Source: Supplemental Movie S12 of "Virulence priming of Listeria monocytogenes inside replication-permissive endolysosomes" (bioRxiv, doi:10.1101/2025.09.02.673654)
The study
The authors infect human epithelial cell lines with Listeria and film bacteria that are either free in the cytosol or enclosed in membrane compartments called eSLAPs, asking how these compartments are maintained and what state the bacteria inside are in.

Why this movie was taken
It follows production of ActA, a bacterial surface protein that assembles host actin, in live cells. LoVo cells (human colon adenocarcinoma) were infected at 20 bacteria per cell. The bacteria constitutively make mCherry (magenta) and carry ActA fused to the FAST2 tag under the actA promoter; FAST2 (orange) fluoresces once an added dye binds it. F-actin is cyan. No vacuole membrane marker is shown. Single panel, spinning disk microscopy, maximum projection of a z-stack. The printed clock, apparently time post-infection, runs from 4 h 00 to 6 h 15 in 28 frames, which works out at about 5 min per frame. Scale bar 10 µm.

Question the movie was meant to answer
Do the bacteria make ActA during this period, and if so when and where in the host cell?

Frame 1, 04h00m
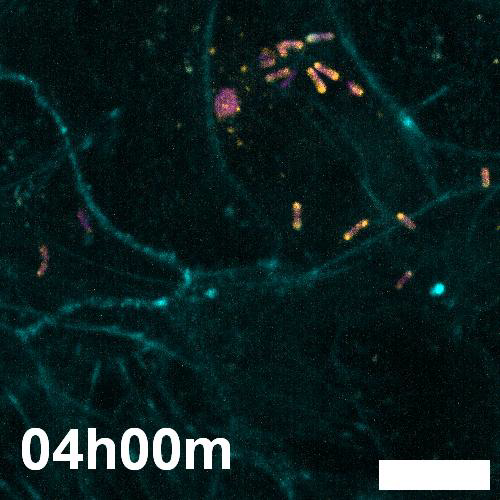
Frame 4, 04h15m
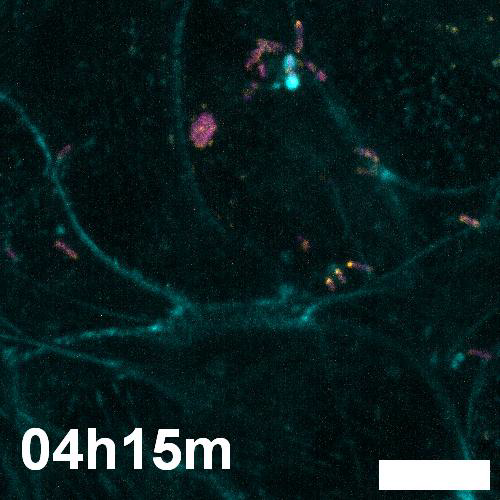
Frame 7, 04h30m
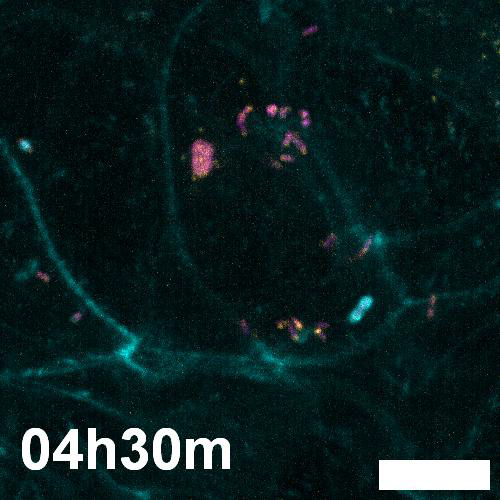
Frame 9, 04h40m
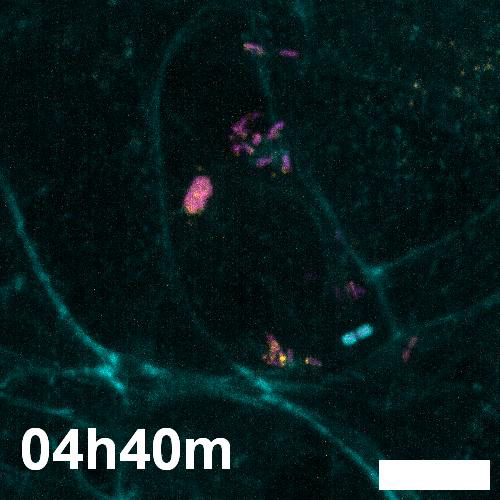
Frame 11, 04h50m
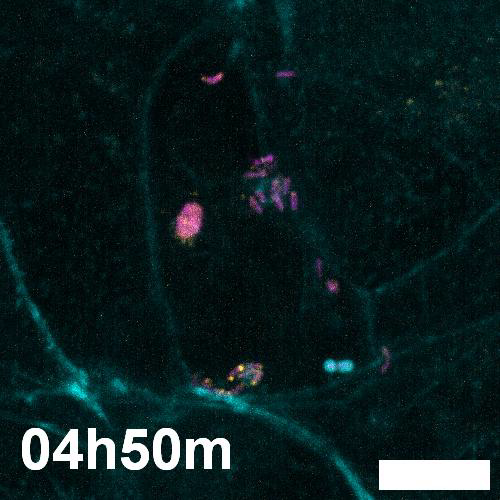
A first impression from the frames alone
The packed Listeria keep or increase ActA while free rods in the same cell lose most of theirs. Seen: at 4h00 free rods have bright ActA-FAST2 poles and the packed body is relatively poor in it. ActA-FAST2 on most free rods then falls, while the body becomes more ActA-rich relative to mCherry by 5h10-5h40 and also grows. On opening (5h50-6h00) individual rods still carry more ActA-FAST2 than neighbouring bare rods. Known: PrfA strongly induces actA in the cytosol, so a long-lived, apparently enclosed pack would not be the expected place for the most sustained ActA. Inference: the enclosed bacteria may keep the actA programme on, or ActA may be protected there from turnover or release. Because all bacteria share the illumination, bleaching alone does not predict opposite trends. Alternatives are dye trapped in the compartment, mCherry saturation, or low oxygen slowing mCherry maturation (FAST needs no oxygen) and so raising the ratio.

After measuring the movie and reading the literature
Enclosed Listeria keep ActA tag signal, free fade
In the single compartment filmed (1 of 1), packed Listeria kept a steady level of glowing ActA tag per bacterium for nearly two hours while free Listeria in the same field lost about two thirds of theirs, but whether the free ones lost the protein or only its glow is untested.

ActA lets Listeria build host actin on its surface. This movie follows one packed body of bacteria, which the authors call an eSLAP, and free rods around it. The test that would decide the cause, a FAST2 control for bleaching, does not exist in the paper's files, and the reporter appears in one movie with one pack.

The contrast itself is there. Free rods without actin coats fell from a median FAST2/mCherry ratio of 1.14 (32 rod-objects, frames 1-4) to 0.32 (23, frames 17-20) with steady mCherry. Objects close to the pack, roughly in its own cell, fell the same way, 1.16 to 0.32. The pack started at 0.98, dipped to 0.73 and ended at 1.08, while its total FAST2 and mCherry each rose about threefold. At first 9 of 14 free objects matched or exceeded the pack; after 5h00, 0 of 66 did. Clipping, offset and colour separation do not remove this. "Keeps" is secure; "increases" is not, because of the dip and of red clipping in up to 22% of the pack.

When the pack opened, FAST2 summed over its surroundings fell 47% in 25 minutes with no fall in mCherry. That rate, 0.029 per minute, cannot be told from the free-rod rate of 0.024 +/- 0.006, unless a floor is assumed. A few released chained rods stayed bright.

Continued synthesis in the pack is a strong inference and agrees with the authors' reporter and antibody data. Why exposed rods fade is untested. Photodamage of the tag is a leading candidate: it depends on oxygen, spots away from bacteria fade too, and steady synthesis or low oxygen in the pack would give opposite trends under shared light. Against an actA shut-off, actin-coated rods became more common as FAST2 faded, from 4 of 61 to 25 of 60 objects, although a native actA copy probably remains in the strain. So FAST2 brightness here should not be read as functional ActA.

The source shows the contrast in Fig 5E but discusses only ActA inside eSLAPs; Figs 6 and 7 do not address it. The nearest other paper reports ActA-negative bacteria in late vacuoles over days. What is left as new is a measured, unexplained divergence in one pack. Constitutive surface FAST2 filmed at two light doses, plus anti-ActA staining at 4 h and 6 h, would settle it.

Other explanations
(a) Photodamage with unequal synthesis or oxygen, about 50% as main cause of the free-rod fading. For: FAST tags are damaged by oxygen-dependent photochemistry (PMC5615068, a check, measured on Y-FAST:HMBR); decline begins with filming; off-bacteria puncta fade; post-opening loss is compatible with the same rate as free rods. Against: polar orange persists about an hour on one cluster; needs synthesis or protection in the pack. The first reader's claim that shared light rules bleaching out does not hold.
(b) Real loss of ActA-FAST2 on exposed rods by shedding, degradation or lower expression, about 30%. For: follows release. Against: more actin-coated rods with time; actA is normally induced in the cytosol; no antibody series.
(c) Dye supply or trapping, about 10%. For: loss after opening. Against: permeant dye, free rods brighter than the pack at 4h00.
(d) Soluble ActA-FAST2 in the lumen lost on rupture, about 15% as a contributor. Against: released rods still carry signal and lose it gradually.
(e) Clipping, offset, unmixing or crosstalk: rejected for the contrast (late-rod ceiling about 0.3 of M), not for the small late rise.
(f) Slow mCherry maturation in low oxygen, about 5%: cannot explain free-rod loss with steady mCherry.
Causes can combine.

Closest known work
Nearest, opened: the source preprint 10.1101/2025.09.02.673654. Same movie; already reports ActA made in eSLAPs. Left as new: only the measured contrast in time (pack steady, free rods fading) and the fading after opening.
PMC7580998 (opened, passages): same group, LLO-FAST and growth in eSLAPs of LoVo cells; not ActA.
PMC8371165 (opened, passages): actA reporter and ActA in macrophage phagosomes, where ActA is proteolysed; opposite to a protective vacuole.
PMC5708623 (opened, passages): over days, bacteria stop making ActA and are then trapped in vacuoles; here enclosed bacteria are the ActA-FAST2-rich ones, over hours.
PMC11575702 (opened, passages): low oxygen raises actA expression in culture; not in cells.
PMC5615068 (opened, passages): photo-oxidation of FAST. PMC7519654 (opened, passages): surface InlB-FAST.
An N-end-rule ActA turnover paper is recalled only; searches 10 and 15 did not find it and it is not used.

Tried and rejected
Clipping (unclipped pixels), offset (matched brightness), unmixing coefficient, crosstalk (bounded by late free rods), pooling of several cells (near-pack objects give the same fall), general dimming (mCherry steady): none removes the contrast.
Tried for support and failed: showing that loss after opening is faster than the ordinary free-rod loss; the result depends on the assumed floor. Linking FAST2 loss to loss of actin recruitment: the opposite was found.
Movie S9 (constitutive GFP): small-object orange steady at 42-45 over 4 h, but crowded, overlapping colours, fixed threshold, and GFP is not FAST; a weak control that does not test FAST bleaching.

